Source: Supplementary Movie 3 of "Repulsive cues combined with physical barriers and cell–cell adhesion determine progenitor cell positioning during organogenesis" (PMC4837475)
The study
The authors use live imaging, genetic manipulation and simulations in zebrafish embryos to ask what determines where motile primordial germ cells (PGCs) are located once they reach the region where the gonad forms.

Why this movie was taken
It tests lipid phosphate phosphatases (LPPs), enzymes related to Drosophila Wunens. Donor cells (red, mCherry) made to express the PGC attractant Cxcl12a, together with either a control protein (photo-activatable GFP) or LPPs, were transplanted at about 4 h post fertilization into host embryos lacking Cxcl12a (medny054 mutants). Host PGCs are green (EGFP). Epifluorescence time-lapse. Text cards introduce sections shown one after another: control first, then Cxcl12a+LPPs, which has more than one example. Stars mark LPP-expressing red cells. Printed clock in minutes; the starting time of each section is time after transplantation. The last frame reads 120 min. Frame interval not stated. Scale bar 50 µm.

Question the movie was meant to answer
How do PGCs behave around Cxcl12a-expressing cells, with and without LPPs?

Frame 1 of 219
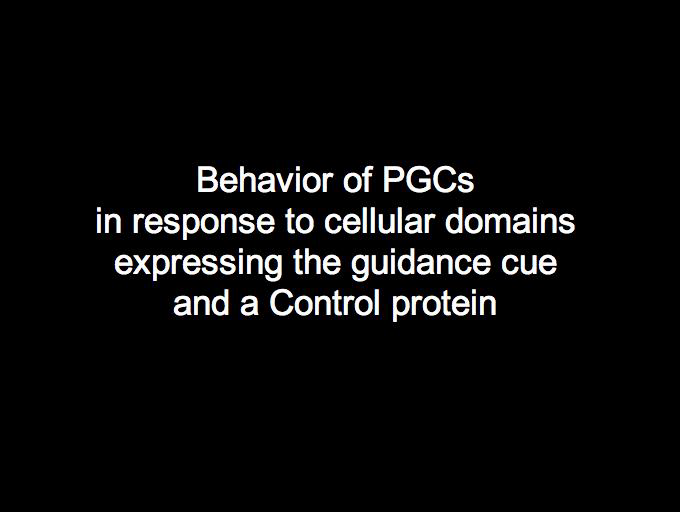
Zebrafish primordial germ cells (PGCs), the founders of sperm and eggs, are specified away from the future gonad and must crawl there as single cells. Other work shows that they move by blebbing: actomyosin contraction and cytoplasmic flow inflate the membrane at the front, while the receptor Cxcr4b biases direction toward Cxcl12a secreted by somatic cells. Without Cxcl12a, PGCs remain motile but lose direction. The mutant hosts here therefore offer a nearly blank background, in which transplanted donor cells should be the main source of attractant. The mCherry label will mark that source and EGFP the responding PGCs.

The experiment asks whether attraction alone settles where PGCs end up, or whether LPPs on the same cells can change it. LPPs are membrane enzymes that dephosphorylate extracellular lipid phosphates. In Drosophila, the related Wunens keep germ cells out of tissues that express them, probably by depleting a lipid that germ cells need. If LPPs act similarly in fish, PGCs might approach the source yet avoid settling among its cells.

No cells are visible yet: the opening card announces the control, in which donors carry Cxcl12a plus an inert protein. This sets the baseline for attraction without added LPPs.

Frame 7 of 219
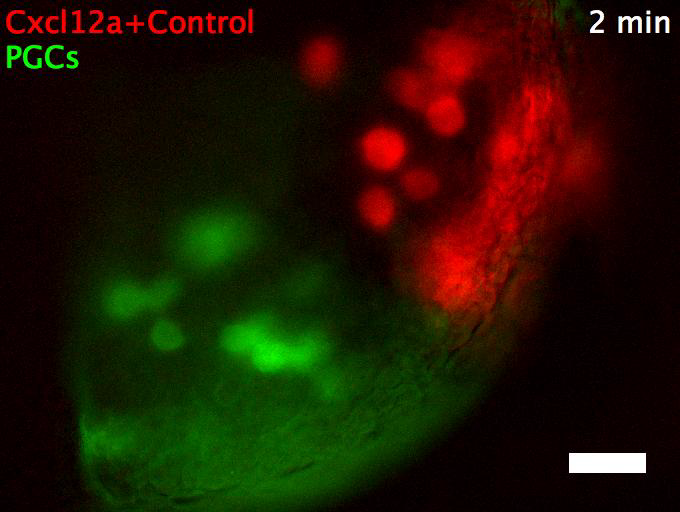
The control begins with the attractant source and the responding cells still apart. At 2 min on the clock, the mCherry-labelled donors form a dense domain along one side of the embryo, with several separate, rounded cells beside it that have probably not yet packed into host tissue. The PGCs lie in a loose group across a gap of very roughly 60-70 µm, several cell diameters, and none is clearly among the donors. Some PGC signals are elongated, but blur prevents telling a stretched migrating cell from two touching ones.

In this Cxcl12a-deficient host, the donors should be the main source of a new gradient, which needs time to build as the chemokine is secreted and spreads between cells. The separation probably reflects where the graft was placed, and is not yet a response. Faint EGFP in the surrounding tissue is probably residual somatic reporter or yolk background. Directed migration would show as PGCs closing this gap.

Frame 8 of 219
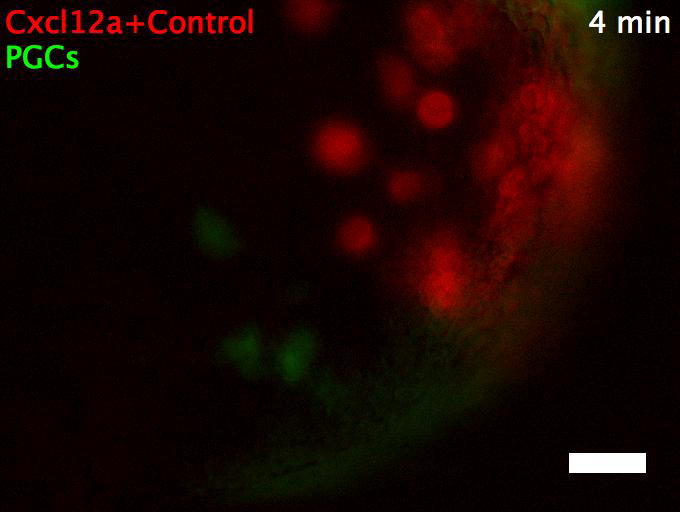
The PGCs have not yet shown directed movement toward the donors. The most easily followed PGC stays nearly in place, and the bright elongated signal now resolves into two adjacent cells, so it was probably a touching pair and not one stretched migrating cell. EGFP dims in the PGCs and the surrounding tissue together, so this is probably an acquisition change, and the PGCs no longer seen need not have left.

The donors move more. The loose, rounded cells spread apart in different directions, some by about 20-35 µm, while the PGCs barely shift, so whole-embryo drift alone cannot explain it. For 2 min this is faster than crawling usually reported for zebrafish cells at these stages; these cells are probably being carried passively before they integrate. Any slight narrowing of the gap therefore comes from the source moving. The lack of response fits a chemokine gradient still building, but one short interval cannot establish that.

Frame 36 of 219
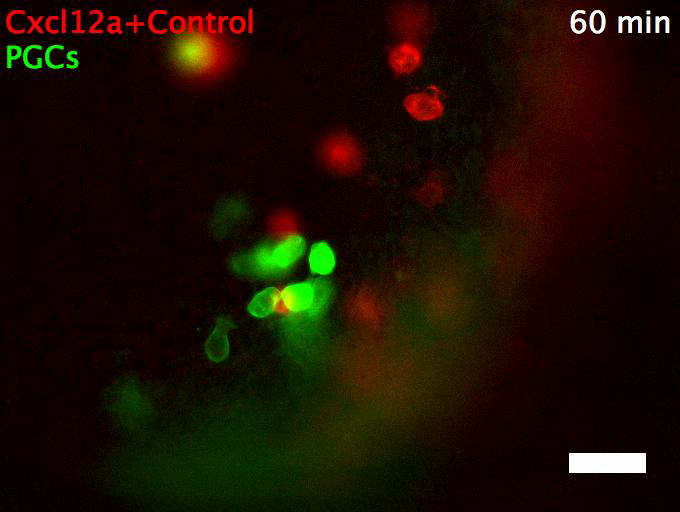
The control PGCs now move to Cxcl12a-producing donors, and several gather against them. One PGC reaches a detached donor by about 22 min. By 32 min two smaller donor cells lie there, probably after division, and that PGC remains against them. It rounds up at 46-48 min and by 50 min two equally bright PGCs sit in its place, most simply by division, though a second arrival remains possible. Other PGCs then converge from the far side, roughly 2-4 µm/min, and by 60 min several crowd around the donor pair, while another overlaps a donor farther off.

The donor also drifted toward the PGCs, but convergence from a scattered group onto so few cells fits Cxcr4b-guided chemotaxis up a local gradient. A trailing PGC is pear-shaped, its narrow end toward the cluster, perhaps a protrusion; at least one PGC remains distant. Overlapping signals mean stacking in depth, not fusion.

The dense graft is not the only goal: single nearby donors are sufficient targets.

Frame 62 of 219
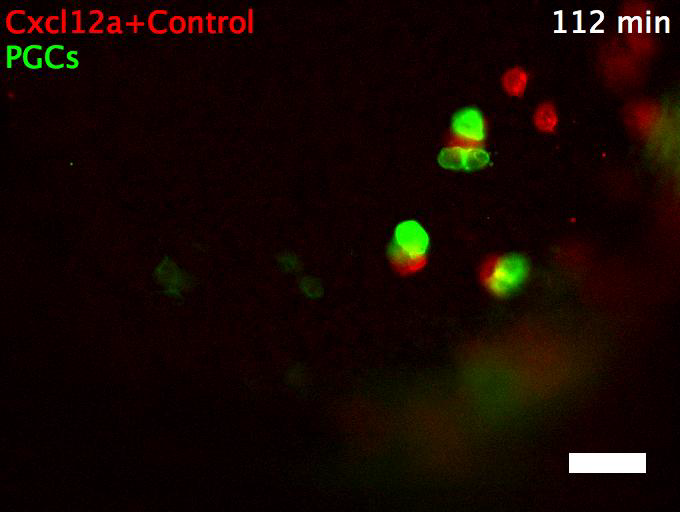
The control PGCs now settle into small groups on individual Cxcl12a donors, which suggests that several local gradients compete for them. The 60 min crowd separates into two donor-centred groups, and a third donor, without a clear partner earlier, gains PGCs by about 74 min. At 112 min all three still carry them. The PGCs probably remain motile there, because in one group they change sides between 104 and 112 min until the donor lies between a bright PGC and a dimmer pair. A steep Cxcl12a peak would keep turning them back toward the source.

Retention is incomplete even without LPPs. A bright PGC, probably one of the pair that sat on the first donor, leaves the crowd at roughly 4 µm/min. A dimmer PGC moves off another donor's group at about 66-70 min. Both near a further donor by 86 min, then become untraceable under blurred signal, so a PGC can exchange one plain Cxcl12a source for another.

Fainter PGCs stay roughly 60 µm or more away, and some donors remain bare. Bare donors shift about 85-145 µm in the same general direction as the groups, so most of that travel is probably gastrulation movement or embryo drift, not chemotaxis.

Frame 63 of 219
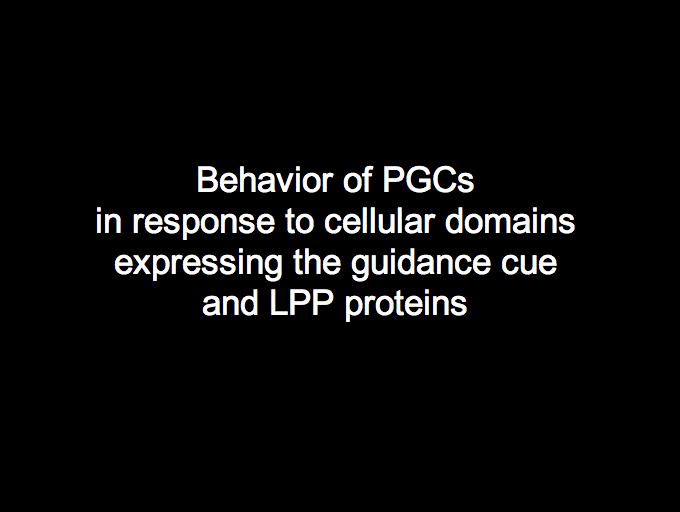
The control ends with PGCs still held against three Cxcl12a donors, and this card opens the test in which donors carry both Cxcl12a and LPPs. No cells are visible, so nothing yet shows how PGCs respond. What follows should be a different embryo, so cells cannot be followed across the cut.

Because the inert control protein left most responding PGCs able to reach and stay on single donors, that contact is the benchmark. If LPPs act like Wunens, removing extracellular lipid phosphates around the donors, PGCs could still read the chemokine at a distance but stop short, turn back, or leave after touching. If LPPs merely lowered Cxcl12a output or donor health, PGCs should instead wander without approaching. Control-like clusters would mean that LPPs do not override the attractant here. Approach and retention therefore need judging separately. One departure would not be enough, because two control PGCs also left donor groups for another donor; repeated departures with no lasting clusters would be.

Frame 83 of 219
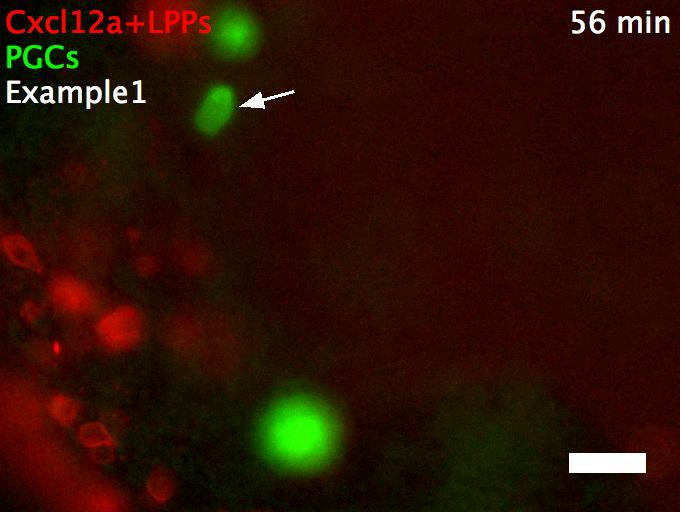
In the first LPP example, at 56 min, most donors carrying Cxcl12a and LPPs have no PGC against them. Three PGCs are clear. The arrowed one lies very roughly 100 µm from the nearest faint donors in the main scatter and farther from the bright ones. A large, defocused PGC also sits apart. The third borders a blurred mCherry signal, but depth is unresolved, so this could be contact or mere overlap.

By 60 min the control PGCs were already crowding onto donors. The sparse contact here could reflect LPPs, but also a graft placed farther away, fewer PGCs or a weaker gradient, and a single view of a new embryo shows no direction of travel.

The arrowed PGC is elongated, as a polarized migrating cell can be. Its long axis does not reveal which end leads, so whether it senses Cxcl12a is still open. The test is whether it approaches donors and, if so, stays.

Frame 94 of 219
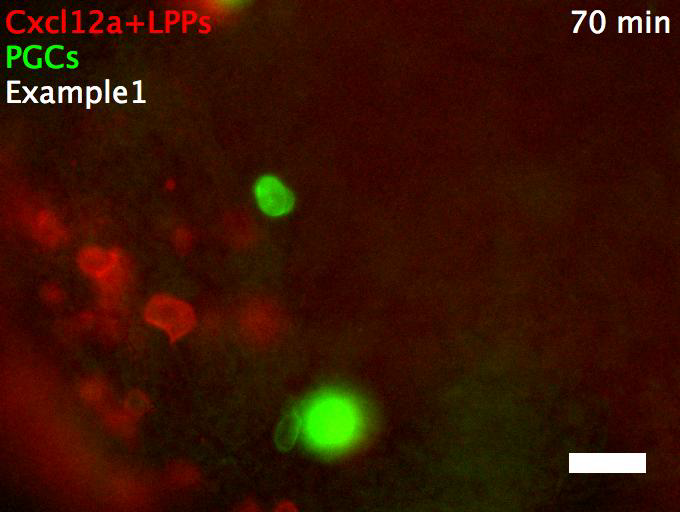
The arrowed PGC can still find donors carrying LPPs: it travels toward the donor scatter and nears the starred, out-of-focus donor. It covers nearly 70 µm in 14 min, about 5 µm/min, while its centre-to-centre distance to that donor shrinks from about 95 to 30 µm. The donors shift roughly 35 µm in a partly different direction, so tissue drift alone cannot explain the closing gap. This fits Cxcr4b-guided chemotaxis and weakens the idea that LPPs simply abolish Cxcl12a output, although one track could also be a chance run. The PGC keeps reshaping and turning, as a motile cell would. Contact is not yet resolved, so retention remains untested.

The large, bright PGC mostly shifts with the tissue. From 64 min a dimmer, membrane-outlined round body appears on its donor-facing side and then elongates. At about 15 µm across and lasting at least several minutes, it could be an unusually large bleb or a separate cell coming into focus. The third PGC is leaving view, so its possible donor contact stays unresolved.

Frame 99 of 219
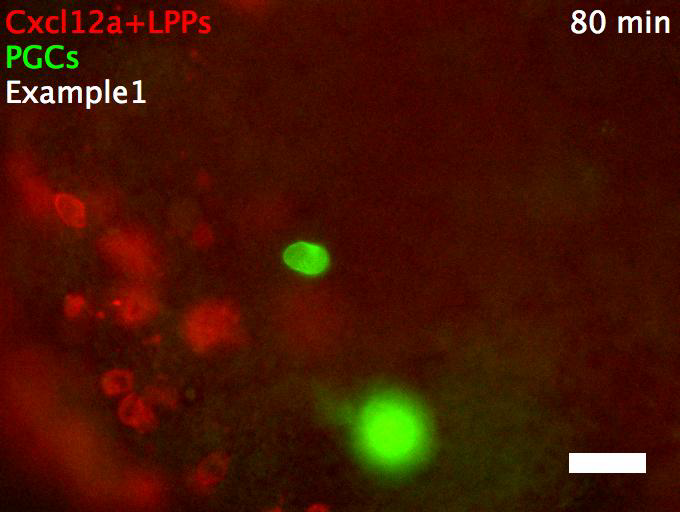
The arrowed PGC approaches a donor carrying LPPs but does not settle there. It passes the donor it had neared, their separation growing from about 30 to 40 µm, and heads for a blurred donor farther on. That second gap halves from about 80 to 40 µm by 78 min, then stays there at 80 min. Donors drift about 20-35 µm across the PGC's path, so most of this travel is the cell's own crawling. It rounds up, elongates and reorients, as a motile PGC would.

Responding to Cxcl12a without being held fits attraction overruled at short range by LPPs. However, competing donor gradients could also redirect it, and contact was never resolved. A focus shift at 80 min blurs the nearby donors, so the pause is uncertain.

The dim body beside the large, bright PGC is now more likely a separate cell or fragment than a bleb. It persists to at least 78 min, extends a thin spike, and a gap opens between them.

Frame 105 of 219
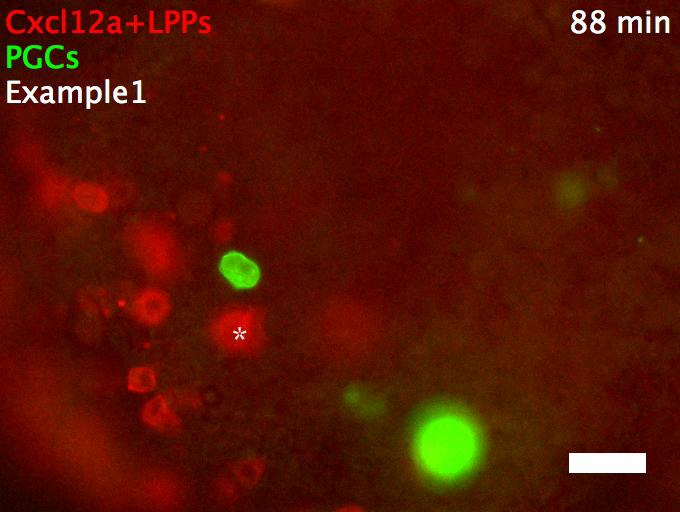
The arrowed PGC leaves one donor expressing LPPs and crawls to the next, now starred, again without docking. Centre to centre, it ends about 80 µm from the first donor, up from 40 µm, while its gap to the starred one shrinks from about 75 to 40 µm by 86 min. It travels roughly 45 µm against the opposite drift of the donors, so its motility, not tissue movement, closes the gap.

From 86 to 88 min it slips past alongside, leaving about 10 µm between visible edges, although the donor is out of focus. Moving between sources fits Cxcl12a attraction with weak retention, perhaps because LPPs deplete a lipid PGCs need nearby, but a stronger competing gradient remains possible.

The dim EGFP body lags behind the large PGC and resolves as a small two-part object, further favouring a separate cell or fragment over a bleb.

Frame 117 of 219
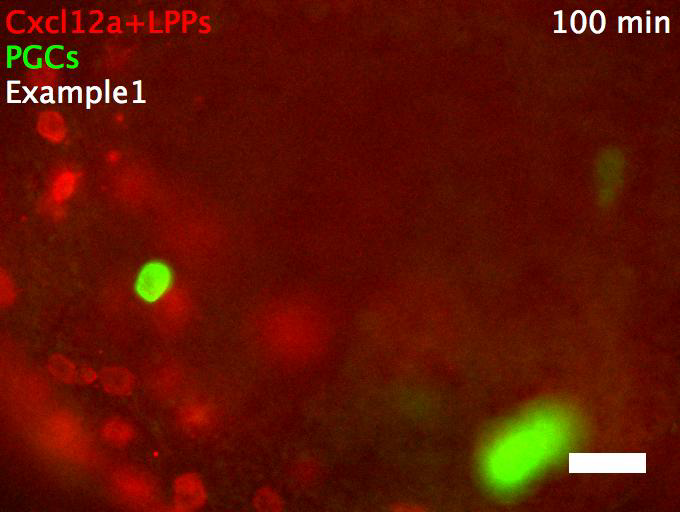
The arrowed PGC leaves a second donor expressing LPPs and reaches a third, so it still moves between Cxcl12a sources without settling. It crawls about 55 µm in 12 min while the donor it left drifts roughly 35 µm the other way, opening their separation from 40 to about 95 µm. Meanwhile its centre-to-centre gap to the next donor, starred at 94 min, shrinks from about 60 to 20 µm by 96 min. Their outlines then meet or overlap, and by 100 min the PGC has slid across to the donor's other flank.

This is the closest approach so far, which weakens a strict "stops short" reading; weak retention after attraction fits better. The last encounter spans only a few minutes, however, and the donor has blurred, so contact and departure are both unproven.

The large PGC, nearly round at 88 min, lengthens along one axis while it narrows, from about 47 by 44 to 67 by 37 µm, and becomes two-lobed by 100 min. Blur and saturation inflate these sizes, but simultaneous narrowing suggests that one cell may be dividing. Two stacked PGCs sliding apart would look similar, so this is open.

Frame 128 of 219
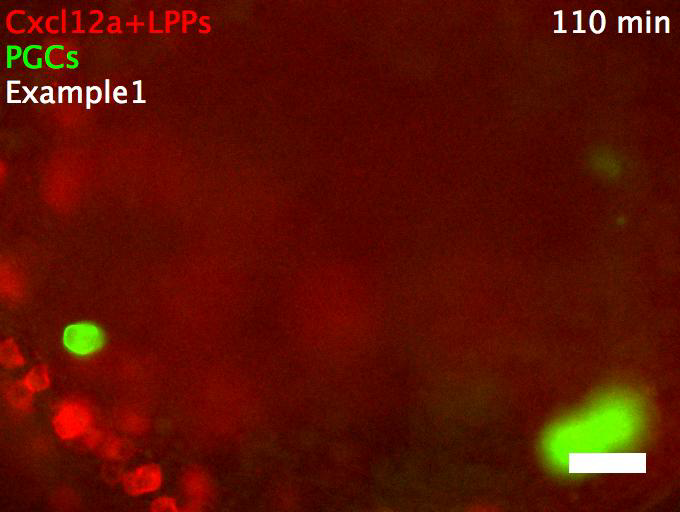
The arrowed PGC leaves its third LPP-expressing donor, so that close encounter also failed to hold it. Centre to centre, their separation grows from about 20 to 45 µm by 104 min, while the PGC closes on a blurred, newly starred donor from roughly 70 to 30 µm. It is crawling: it covers nearly 40 µm in those 4 min, when nearby donors shift much less.

At 104 min a dimmer, rounded lobe faces the new donor, probably a bleb at the leading edge. The PGC then slows, rounds up with the gap almost unchanged, and by 110 min has turned sideways past this donor toward the denser scatter. Repeated approach and turning support attraction with poor retention near LPPs, perhaps through local lipid depletion. Stronger Cxcl12a from the many donors ahead could also pull it onward.

The distant bright signal stays two-lobed without separating further, so two cells remain likely but unproven.

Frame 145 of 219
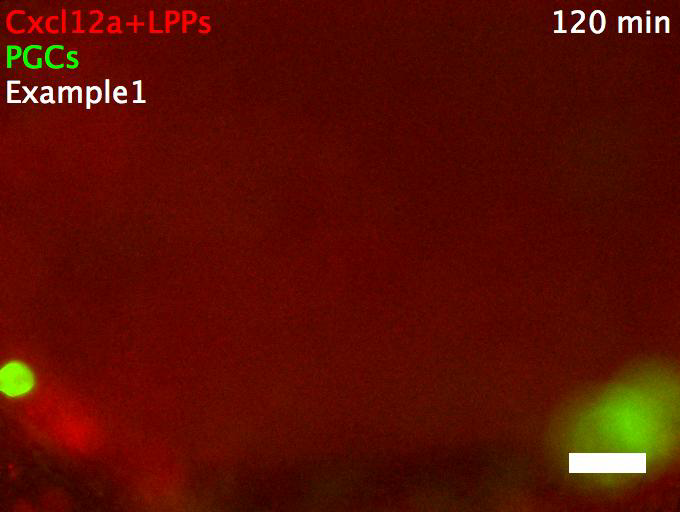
The arrowed PGC reaches the denser group of LPP-expressing donors that it had turned toward, yet again keeps moving. It first meets a small donor, starred at 112 min: their centres are about 24 µm apart then and about 18 µm by 114 min, when their outlines abut. Meanwhile its centre-to-centre gap to the larger bright donor closes from about 53 to 33 µm. That donor shifts toward it too, but the PGC makes most of the approach. At 114 min it pushes a rounded lobe toward the bright donor, probably a leading bleb, and by 116 min they also abut, about 22 µm between centres, with blurred donor signal still against its other flank.

The PGC then rounds up and slides about 24 µm in 4 min along the group, while the bright donor signal barely shifts. Touching therefore seems possible, and LPPs are better read as weakening retention than as barring approach. Another donor could also have drawn it on. With donors defocused and the PGC at the field edge at 120 min, whether it truly left the group stays open.

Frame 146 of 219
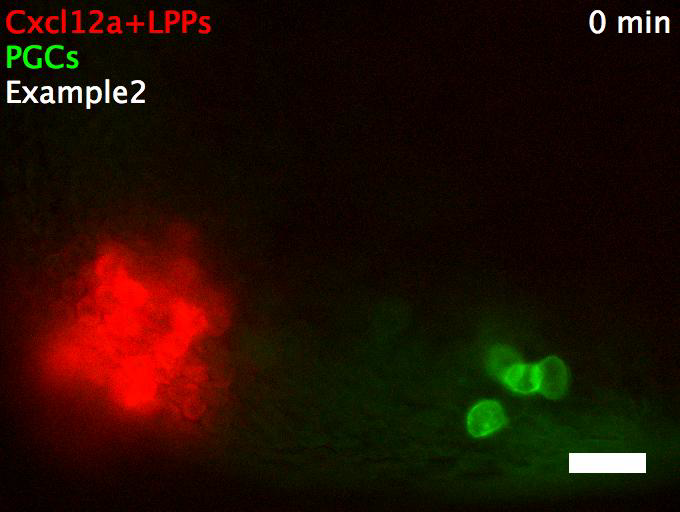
A second embryo begins with its Cxcl12a source and its PGCs well apart, so the PGCs cannot yet have responded to the LPP-expressing donors. At 0 min the donors form one compact graft about 120 µm across, with a few rounded cells resolvable at its edge. Four PGCs lie roughly 150 µm beyond it: three touch or overlap in a row, and one sits alone. EGFP outlines their membranes, and the lone PGC has a small point facing away from the donors. That could be a protrusion, but it gives no evidence of attraction.

Cxcl12a must probably spread across that gap, or the donors must disperse, before these PGCs gain direction. The gap is more than twice the control's at 2 min, so late arrival alone would not implicate LPPs. The informative test is whether PGCs that reach donors stay. The first example ended with departure from the donor group unresolved, so this embryo offers an independent check.

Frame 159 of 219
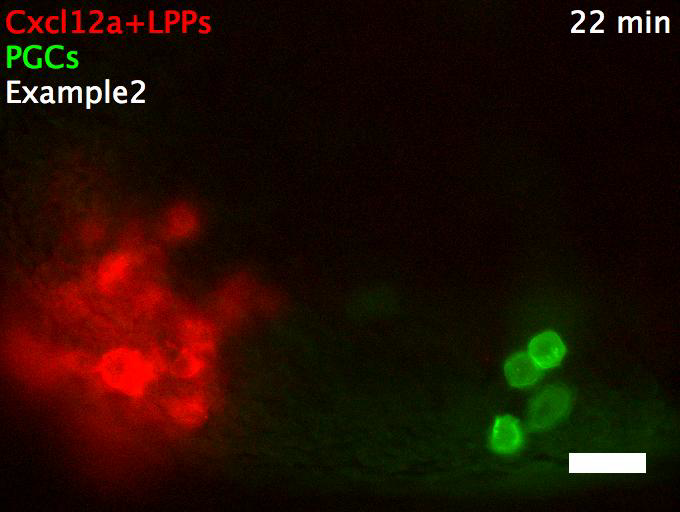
The grafted donors loosen and start mixing with host tissue, while the PGCs show no net movement toward them. By 4 min one donor stands out at the graft's near edge, and it then shifts roughly 20 µm toward the PGCs as it blurs. By 22 min the mass has opened into smaller groups. Donor rearrangement and tissue movement probably bring the source closer, since the gap narrows only from about 155 to 130 µm.

The PGCs are active but undirected. Three in the row separate into a touching pair and a third cell that slides toward the lone PGC, showing a narrow tip at 18 min. Each moves about 10-25 µm, near 1 µm/min or less, and the lone cell ends slightly farther away. The cells move in different directions, so drift alone cannot explain this.

Such local shuffling suggests that little Cxcl12a gradient has reached them, or that they are not yet responding. Because none has met a donor, this says nothing yet about LPPs. A faint defocused EGFP signal in the gap may be a fifth PGC.

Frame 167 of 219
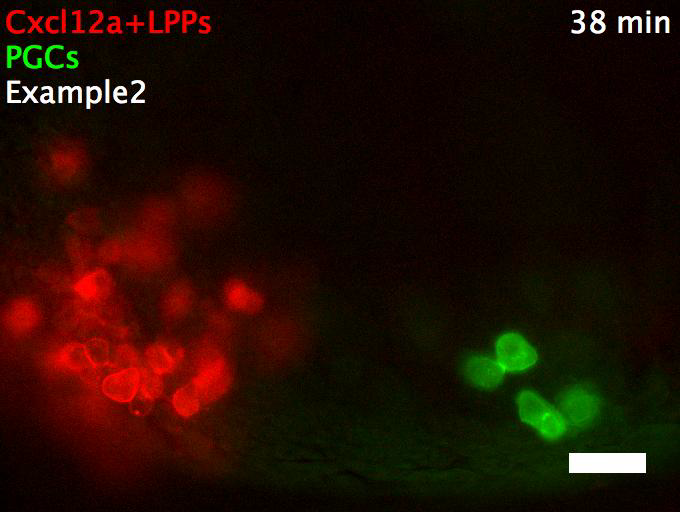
The PGCs remain motile but still show no shared direction, so a Cxcl12a gradient has probably not yet organized the group. Between 22 and 36-38 min, the touching pair shifts about 20-25 µm toward the donors, roughly 1.5 µm/min. The PGC that had been nearest the donors moves about 25 µm away, meets another by 28 min, and this second pair ends farther off. Opposite movements in neighbouring cells rule out uniform drift; the first pair may be sensing attractant, but a random run fits equally well.

The retreating PGC bears narrow points at 24-32 min and by 38 min a larger, dimmer lobe facing the donors. This could be a bleb that may precede a turn, or an overlapping cell.

The donors disperse further, and the largest rounded one is replaced by smaller cells by 36 min, probably after division, though focus also changed. A blurred donor now lies very roughly 100 µm from the nearest clear PGC. With no contact, LPP effects on retention remain untested.

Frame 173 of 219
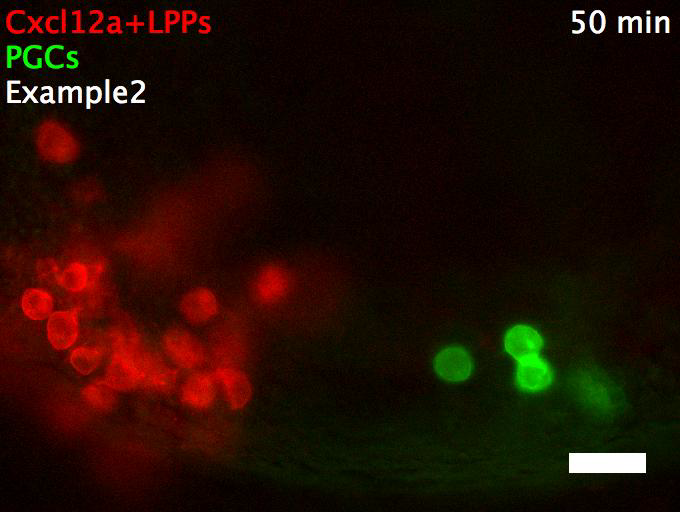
The PGCs swap neighbours, and one makes its clearest run toward the LPP-expressing donors so far, but does not sustain it. The dimmer member of the leading pair breaks away and crawls nearly 30 µm in 6-8 min, about 4 µm/min, elongated along its path. From 46 min it rounds up and slips back slightly. Its centre-to-centre gap to the nearest sharply outlined donor falls from about 160 to 130 µm, roughly half because that donor drifted inward. This could be early Cxcl12a sensing, but a random run followed by a pause fits as well.

The PGC that had been retreating now reverses: its body follows the dim lobe seen at 38 min, favouring a leading bleb over an overlapping cell. It stretches, touches the stationary PGC by 42 min and stays there, while its former partner moves off and blurs. Such varied paths indicate individual motility without shared guidance. The pause occurs far from any clear donor, so it is not evidence of LPP repulsion.

